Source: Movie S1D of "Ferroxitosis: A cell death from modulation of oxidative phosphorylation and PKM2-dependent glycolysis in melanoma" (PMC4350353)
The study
The authors treat cultured human melanoma cell lines with menadione, a redox cycling vitamin K metabolite, and test how it affects viability, mitochondrial respiration and energy supply, and what kind of cellular response is involved.

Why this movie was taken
It belongs to a set of four live-cell recordings of mitochondrial membrane potential: MEL526 and MEL103 cells, each with vehicle or menadione. By file order this one should be MEL103 (NRAS Q61L mutant) with menadione; the frames carry no label, so the cell line and treatment are not certain. Cells were pretreated for one hour, then imaged for two hours in the presence of TMRM. Red is TMRM, a dye that accumulates in mitochondria according to their membrane potential; loss of potential would lower the mitochondrial signal. Single panel, one field of many cells, 38 frames. The menadione dose for this movie, frame interval and scale are not stated, and no clock or scale bar is visible.

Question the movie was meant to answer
What happens to mitochondrial membrane potential, read as TMRM signal, over time in these cells under this treatment?

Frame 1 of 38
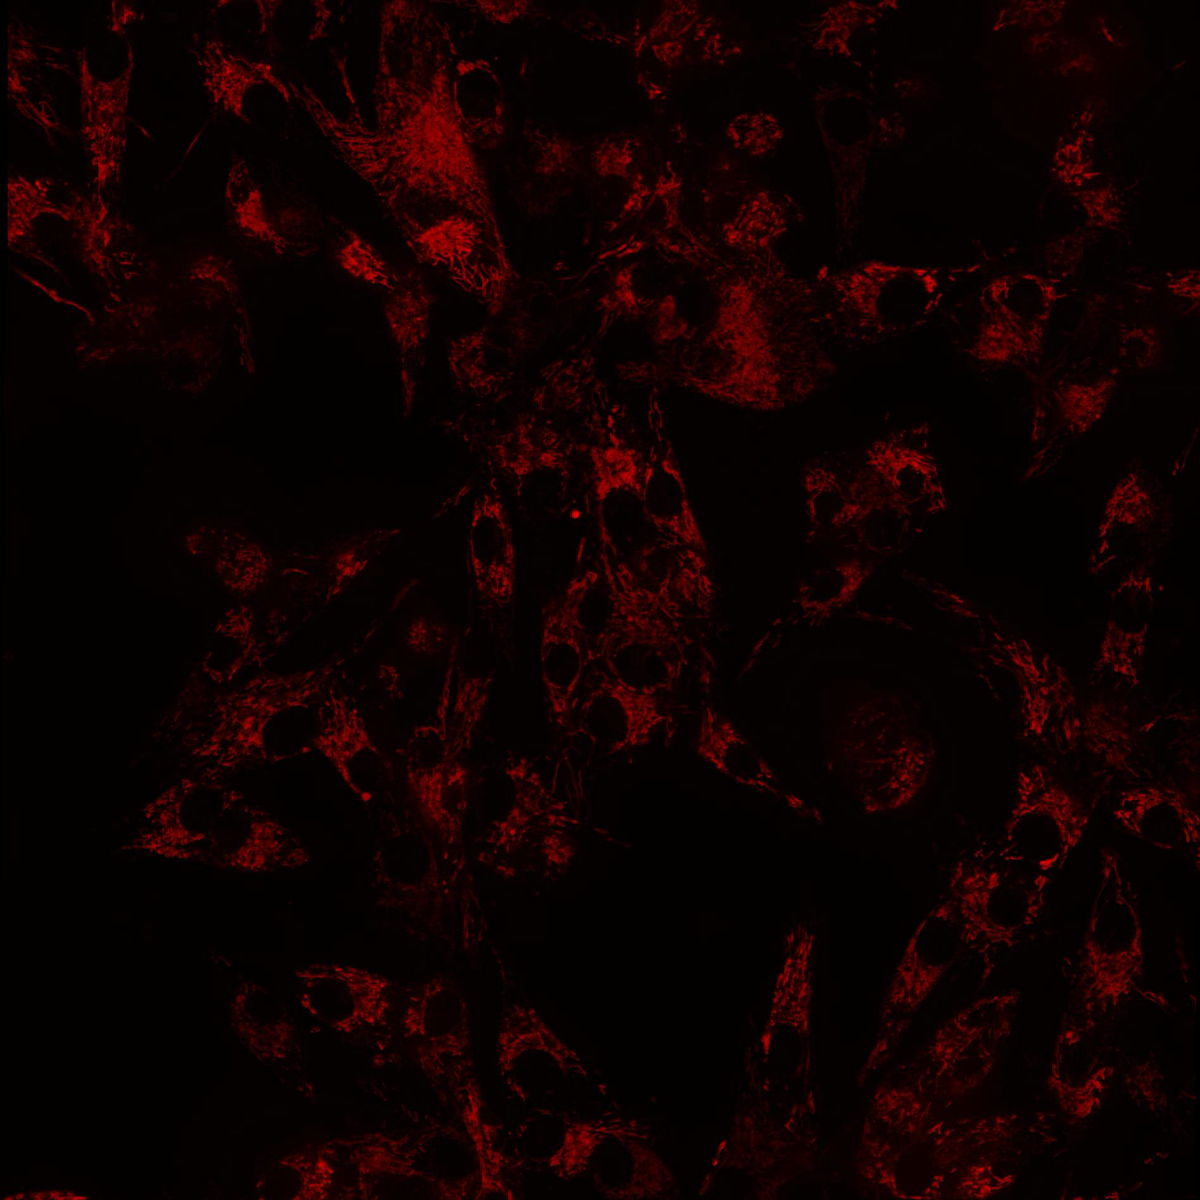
These melanoma cells are holding a proton gradient across their inner mitochondrial membranes. The respiratory chain pumps protons out of the matrix, and the resulting voltage, negative inside, drives ATP synthase and draws in the cationic dye TMRM. In nearly every cell the dye sits in threads and short rods around unstained nuclei and along the thin cell processes, with little haze in the cytosol, so the mitochondria are polarised and the plasma membranes probably intact. The network is still largely filamentous, with long, wavy tubules in the large spread cells and shorter pieces in others. Signal differs between neighbours, which could reflect potential, mitochondrial mass, dye loading or how much of each cell lies in the focal plane.

If this is the menadione recording, the cells have already had an hour of drug. Menadione is known to accept electrons from cellular reductases and pass them to oxygen, making superoxide and draining NAD(P)H and glutathione, and it can also divert electrons from the respiratory chain. Any such stress has not yet collapsed the potential here, though without a pre-treatment image a partial loss cannot be excluded. The coming frames test whether pumping keeps pace: failure should drain TMRM from the mitochondria, perhaps with fragmentation or swelling.

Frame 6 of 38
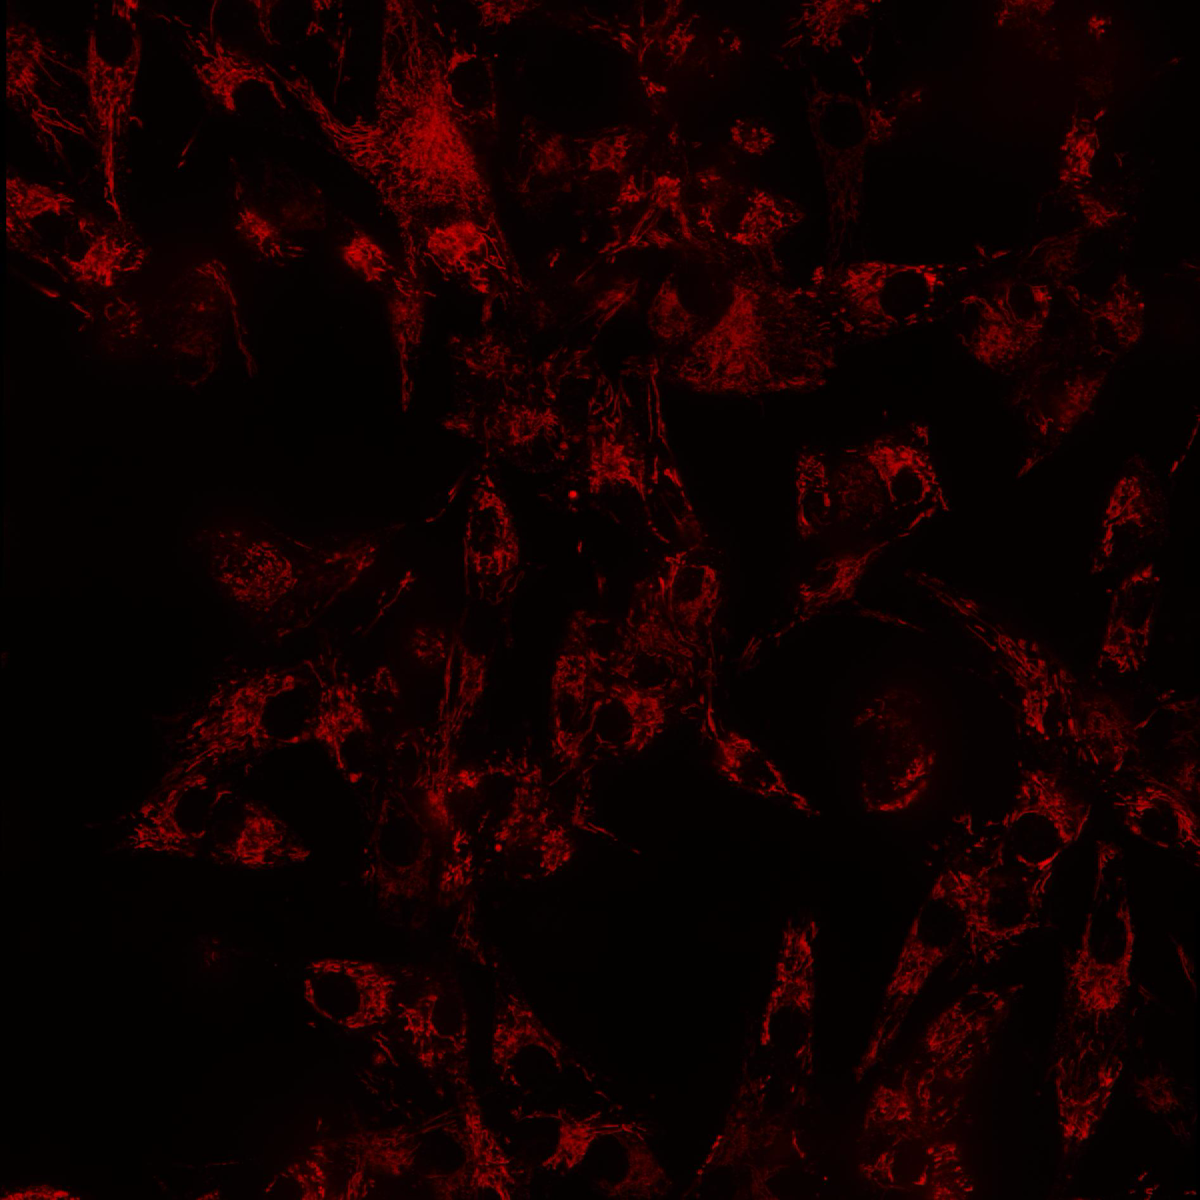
The mitochondria keep their membrane potential and take up more TMRM over this interval: the dye stays in threads and rods in nearly all cells, and cytosolic haze rises no faster than the mitochondrial signal. Most of the gain comes as one step of about 9% between frames 4 and 5, when many cells also shift more than usual. A step of similar size appears at the same frame in the probable vehicle recording of this line, so it probably marks a pause or refocus during dye loading rather than a drug-induced hyperpolarisation. The tubules do not break up or swell. Proton pumping, or ATP synthase running in reverse, is therefore still balancing proton leak.

The cells also remain motile. In the central cluster, the lower cells draw together and a gap opens between them and the upper cells, most clearly late in the interval, while long mitochondria line up along a narrow process at the cluster's edge. This probably reflects actomyosin-driven retraction and crawling, with mitochondria carried along or pulled on microtubules. The local dimming there follows cells moving or leaving focus, so it should not be read as depolarisation.

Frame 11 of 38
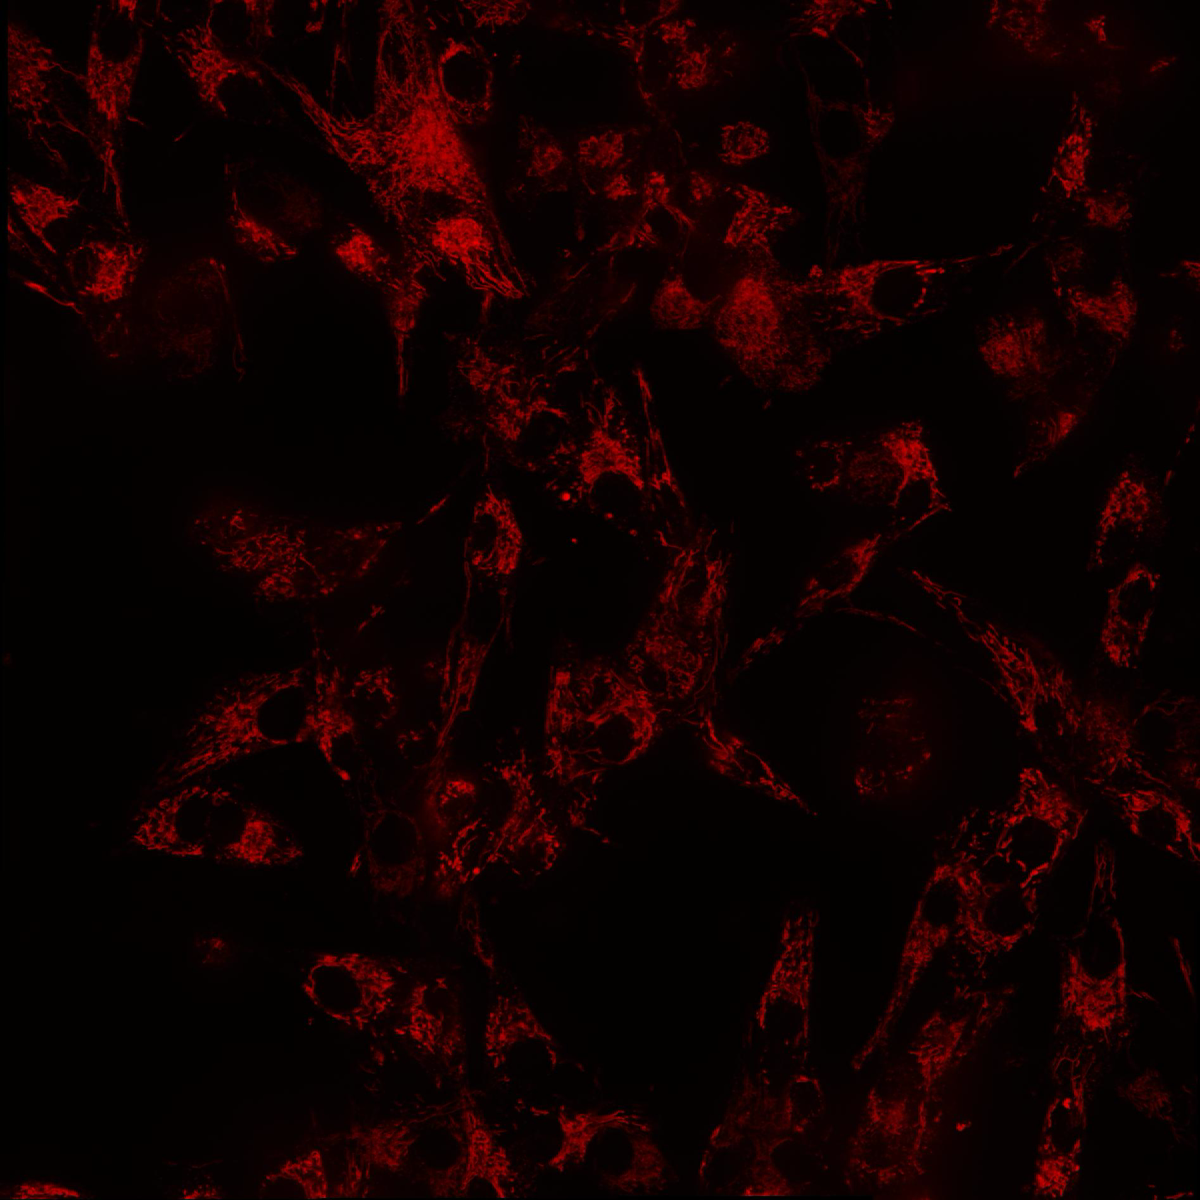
The mitochondrial population still holds its potential: TMRM remains in sharp tubules around the nuclei and along the processes, with no field-wide dimming or spread into the cytosol. Any drug-induced proton leak or electron diversion is therefore still being offset.

The clearest change is in cell shape. A broad, fan-shaped cell in the upper centre quickly pulls in its wide edge, then continues more slowly into a compact, rounded form. Its mitochondria stay bright but crowd together and blur, as expected if actomyosin contraction is thickening the cell above the focal plane. Ordinary trailing-edge retraction or early stress-related detachment could both do this; one cell cannot decide.

The large rounded cell right of centre is the exception, as its peripheral arc of mitochondria fades unevenly to sparse spots. That could be local depolarisation, but a rounded cell can also shift its mitochondria out of focus, and its neighbours keep their signal.

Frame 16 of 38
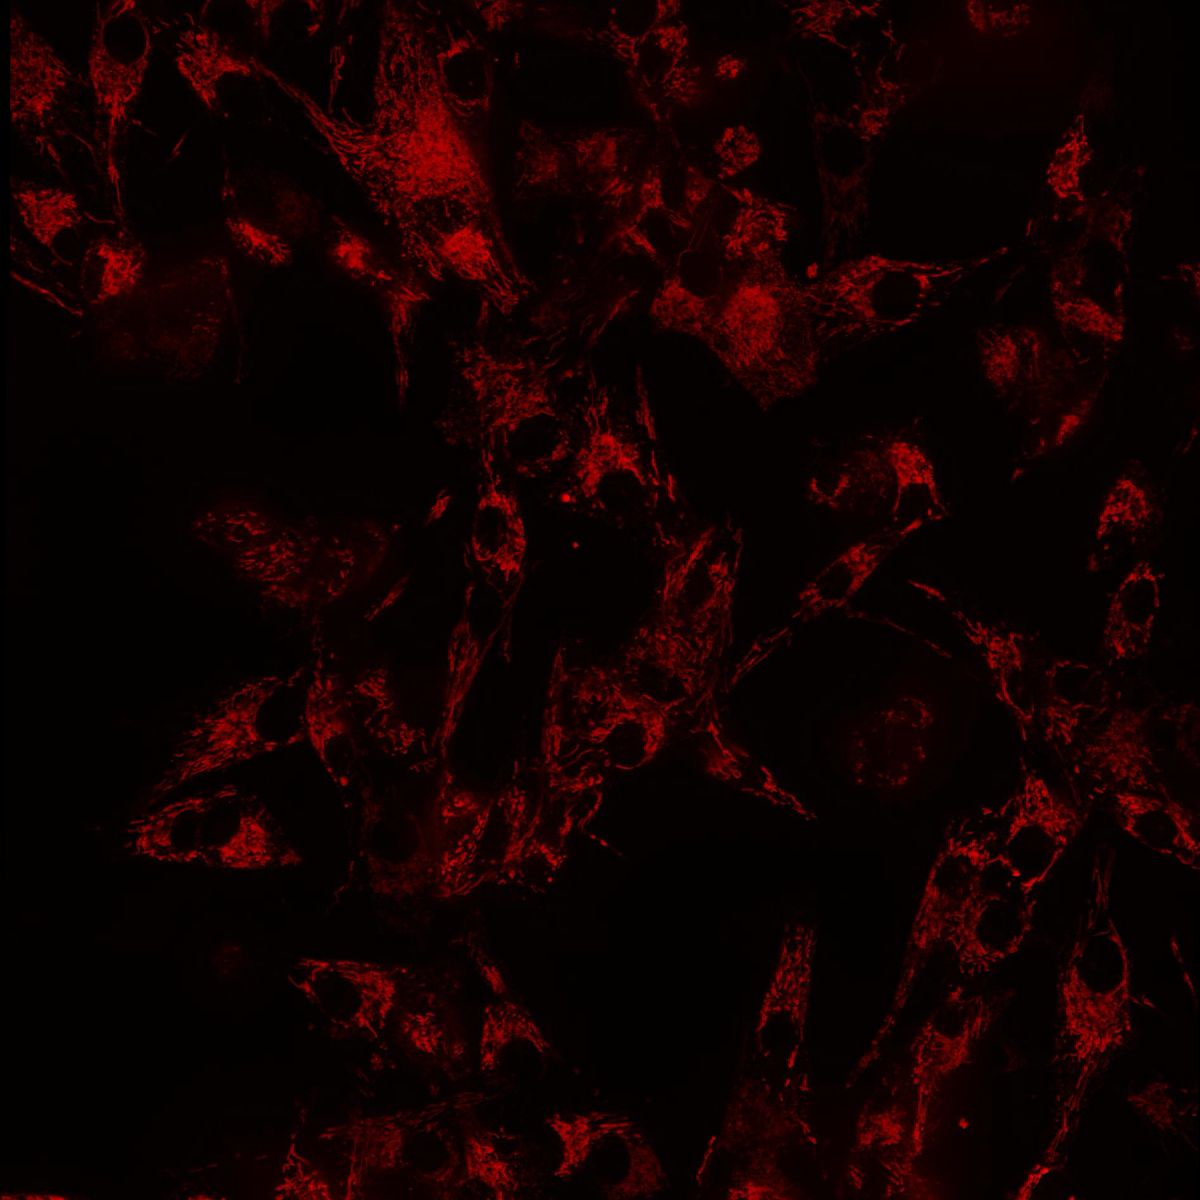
The mitochondria still hold their potential: TMRM stays in distinct threads around the nuclei, with no field-wide loss or spill into the cytosol. Proton pumping is keeping up with leak, and the network has not broken into short, swollen pieces.

Two cells that raised concern earlier now look less like failing cells. The compact cell in the upper centre does not round up further. It draws its lower margin out into a point, and separate filaments become visible near that edge, which fits a reversible contraction during crawling better than progressive detachment. The large rounded cell right of centre keeps weak but distinct mitochondria, now a ring of spots around an unstained middle, so the earlier fading probably owed more to focus or rearrangement than to sustained depolarisation.

Motility continues. Below and right of that rounded cell, a cell at the lower end of a spindle-shaped neighbour moves away, and the spindle's lower process stretches into a thin strand in which the looped mitochondria straighten into a narrow bundle. The mitochondria in its body stay bright, so this is probably tension on the process and transport along it, not a local voltage loss.

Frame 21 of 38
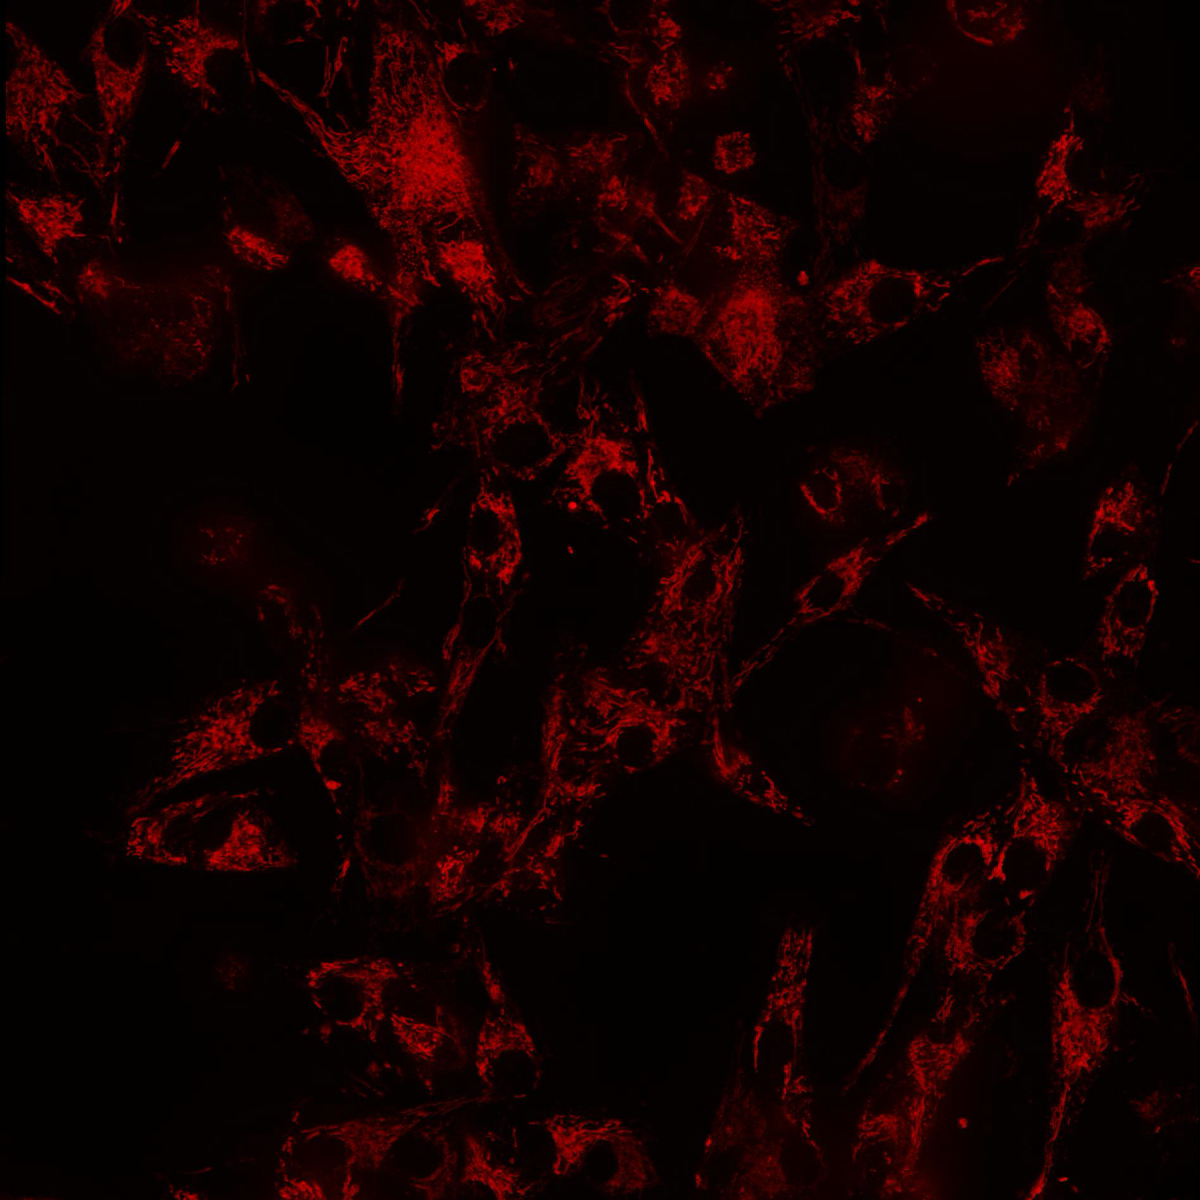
The melanoma population still maintains its mitochondrial potential: TMRM stays in distinct tubules in nearly all spread cells, with no common downward trend.

A few cells depart from this by contracting. The broad body at the left edge of the central cluster stays spread until about frame 19, then comes apart within a frame or two: its far end becomes a small, hazy patch, and a separate arc and a few threads of mitochondria remain on the cluster side. So sudden a change fits release of adhesion and elastic recoil, either of one cell or of two overlapping cells parting. To the right of centre, a cell with a bright mitochondrial cap also changes late and quickly, the cap giving way to a weaker arc that faces another around unstained space. Both probably reflect rounding that lifts mitochondria out of the focal plane. Ordinary retraction, mitotic entry or stress-induced detachment could cause it, and local depolarisation remains possible.

The large rounded cell nearby loses most of its ring of spots, leaving a few spots in faint haze. If potential is failing, it is doing so in single cells rather than across the culture.

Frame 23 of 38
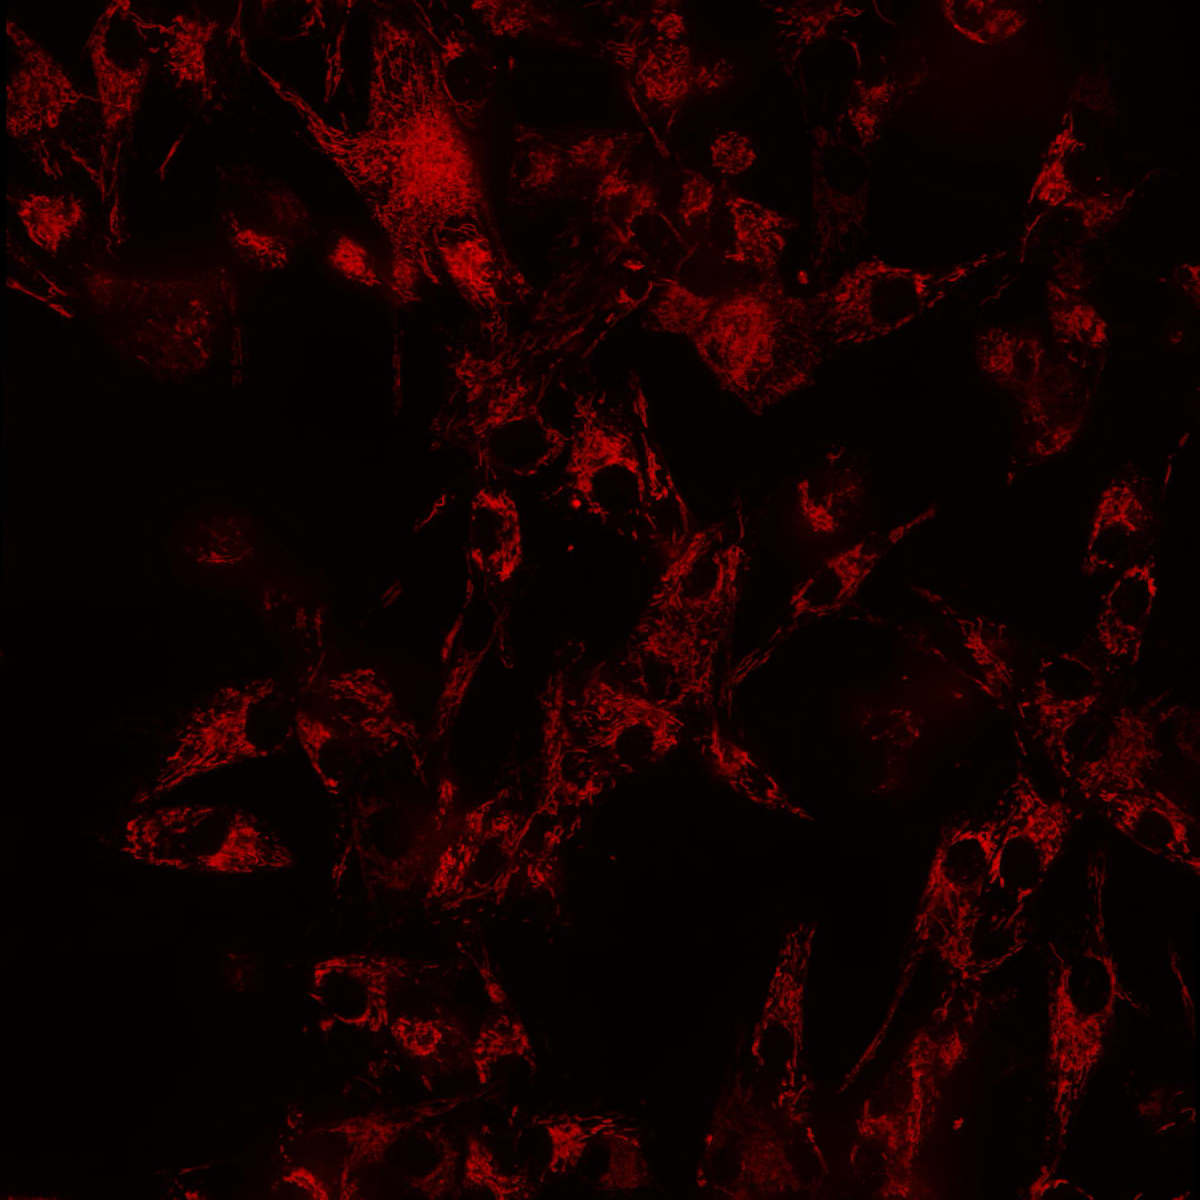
The melanoma cells still hold their mitochondrial potential across this short interval: TMRM stays in distinct threads and rods, with no shared dimming or spread into the cytosol.

Right of centre, the rounded body that had lost its mitochondrial cap shows a compact, bright cluster. It forms from the arc on the opposite side; where the cap lay, only haze remains. The mitochondria of the cluster are clearly polarised, but the cap itself has not come back, so its loss could still be rearrangement, movement out of focus or local depolarisation, and the body may hold more than one cell. The contracted cell in the upper centre also shows clearer filaments through its former blur, consistent with partial flattening. Just beside it, mitochondria become strung along a narrow process, probably on microtubules.

The large rounded cell farther right does not recover: it keeps only a faint central patch and a few spots. A soft, bright patch appears briefly beside it, as polarised mitochondria lying outside the focal plane would. The withdrawn body left of the central cluster also stays dim. Both remain ambiguous between local potential loss and mitochondria lying out of focus.

